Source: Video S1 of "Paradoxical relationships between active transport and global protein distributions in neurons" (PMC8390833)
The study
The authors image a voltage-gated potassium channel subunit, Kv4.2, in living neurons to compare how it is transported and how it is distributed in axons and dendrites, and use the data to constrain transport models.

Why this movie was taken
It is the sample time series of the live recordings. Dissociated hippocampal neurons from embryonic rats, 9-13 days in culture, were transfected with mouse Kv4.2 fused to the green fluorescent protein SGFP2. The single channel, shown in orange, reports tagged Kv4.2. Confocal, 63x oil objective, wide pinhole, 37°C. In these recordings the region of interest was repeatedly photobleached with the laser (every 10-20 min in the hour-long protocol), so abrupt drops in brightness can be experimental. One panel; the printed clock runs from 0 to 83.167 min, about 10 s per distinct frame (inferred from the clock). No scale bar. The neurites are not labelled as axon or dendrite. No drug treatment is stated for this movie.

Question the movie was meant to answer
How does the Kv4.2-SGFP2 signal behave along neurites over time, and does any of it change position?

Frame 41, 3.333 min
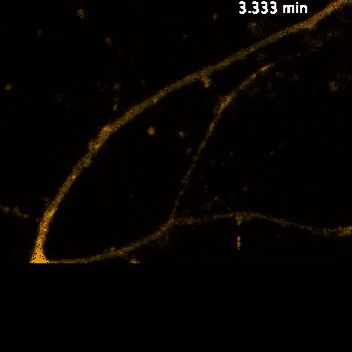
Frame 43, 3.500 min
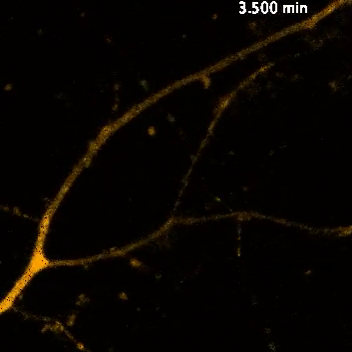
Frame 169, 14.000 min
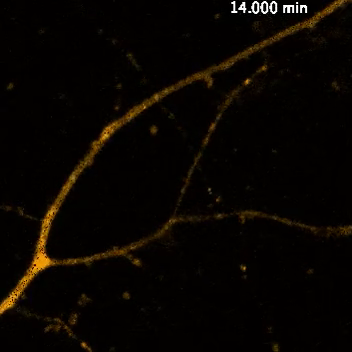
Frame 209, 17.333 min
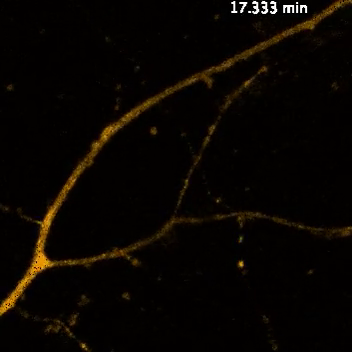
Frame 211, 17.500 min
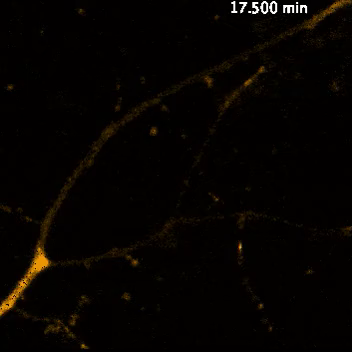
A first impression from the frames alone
The process with the smallest standing Kv4.2 pool shows the most moving Kv4.2. Frames: the crossing process has almost no continuous label, yet beads and streaks run along it in both directions through the movie. The bright daughters show only occasional carriers, even just after a bleach when the shaft is dark enough to reveal them. Known: Kv4.2 is mainly somatodendritic at steady state, so abundant cargo in an axon-like thin process is notable. Inference: visible transport flux may be a poor guide to where channels accumulate. Local delivery and retention, rather than traffic, could set the distribution. Detection is biased toward dark processes, and the identity of the process is unknown.

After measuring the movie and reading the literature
Dimmest nerve branch carries most bright moving channels
In one movie, one thin and probably axonal process with almost no settled potassium channel carries more bright travelling packets per length than most of the bright dendrite around it, which is the main result the authors themselves published.

A potassium channel that settles mainly in dendrites can be seen travelling in a process where little of it settles. The first reader's claim holds for bright carriers, not for every stretch of dendrite, and it is already the paper's headline.

First, what went against it. The proposed refutation was that a background-matched thick daughter would carry as many spots. In its first 100 px it does for dim spots: at threshold 20 the crossing process is denser in only 3 of 15 segment-epochs, at 30 in 6, at 45 in 12. Carriers per hour could not be measured, because track linking failed its shuffled control and did not rank the crossing process first. This is one process, so segments and epochs are not independent.

What is seen: the crossing process is one continuous line over the dendrites, with standing signal 30-43 against 222-397 in the thick daughter and 70-279 elsewhere. Beads move along it both ways. At threshold 30, corrected for shuffled noise and for spots hidden by bright shafts, it is denser than the whole thick daughter, the lower daughter and the branch in 14 of 15 segment-epochs each. Masking is modest: 75-90% of its own spots remained detectable on those shafts. Bleaching is a second bias, since it darkens the daughters' carriers and not the crossing ones; this undermines the reader's first-two-minutes check.

The other movie agrees by eye, with clear tracks in the ankyrin-G-identified axon, but fixed-threshold counts there do not separate axon from bright dendrites.

What is untested here: that the process is an axon (about 90%, no marker), which cell owns it, and that retention sets the distribution. The movie alone does not show a simple inverse relation, since the proximal thick dendrite is rich in both settled signal and dim spots. Bleached shafts also recover, by routes this movie cannot separate.

The source paper counts 4.9 against 0.18 mobile puncta per mm per hour in axons and dendrites, finds 36-fold in 28 same-cell recordings, tests brightness as a confound, and proposes low-specificity traffic with local sequestration. It also reports puncta falling with distance along dendrites (Figs. 2F, 7B), which fits the dense proximal shaft. Fig. S1A-B uses this very movie for the thick dendrite, as a branch with frequent transport. Nothing of substance is left as new.

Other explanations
1. Detection bias from bright shafts. FOR: 19-25% of transplanted spots lost on the thick shaft. AGAINST: the excess survives that correction at thresholds 30-45 except near the branch point; Fig. S4 shows no strong correlation of puncta frequency with brightness. Sole cause about 5%; minor contributor, near certain. Limit: transplanted spots had crossing-process brightness, so recovery of dimmer dendritic carriers is untested.
2. Bleaching erases dendritic carriers only. FOR: bleach steps in daughters only; thick density falls away from its unbleached end. AGAINST: the raw gap persists late in epochs (threshold 30: crossing 57-79, thick 13.9, lower 9.6). Main cause about 10-15%; it may shape the distal falloff, which the paper reports as falling with distance from the soma (Fig. 2F).
3. Dendritic Kv4.2 moves in dim vesicles or by diffusion. FOR: dim spots abound in the proximal thick shaft; bleached shafts recover (thick 28.6 to 79.9 and 25.0 to 73.6 units). AGAINST: recovery may be photophysics or new protein. About 50% that it matters for total protein moved.
4. Noise or compression. AGAINST: shuffled, negative-spot and permuted controls. Under 3% for the bright spots.
5. Thin dendrite, or another neuron's process. Non-axonal about 10%. Parent cell cannot be told; a different cell would remove the within-cell comparison here.

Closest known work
PMC8390833 (source paper; opened): same protein, preparation, comparison and explanation, at population scale with paired cells. Left as new: nothing of substance, only this one unlabelled process.
PMC5201421 (opened in passages): theory of the sushi-belt model, bidirectional traffic plus local capture. No Kv4.2 imaging in the passages read.
PMC9894587 (not opened; listing only): title reports selective delivery of synaptic vesicle proteins to axons, against random traffic with retention. Different cargo, opposite conclusion.

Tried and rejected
- Automatic track linking: failed the shuffled control and did not rank crossing first.
- First 2 min after bleach as the fair window: biased, because daughters' carriers are bleached too.
- Threshold 12: shuffled counts about equal real ones in the crossing process; the thick daughter led after correction (77.7 vs -21.7 to 25.8), unusable as a ranking.
- Fixed-threshold counts in mmc3: did not separate axon from bright dendrites.
- Temporal shuffle over-subtracts in a sparse process by scattering real spot pixels (inference); negative-spot control added for shafts.
- Cannot be run here: axon and dendrite markers, parent cell, full 5 s frame rate, colchicine.

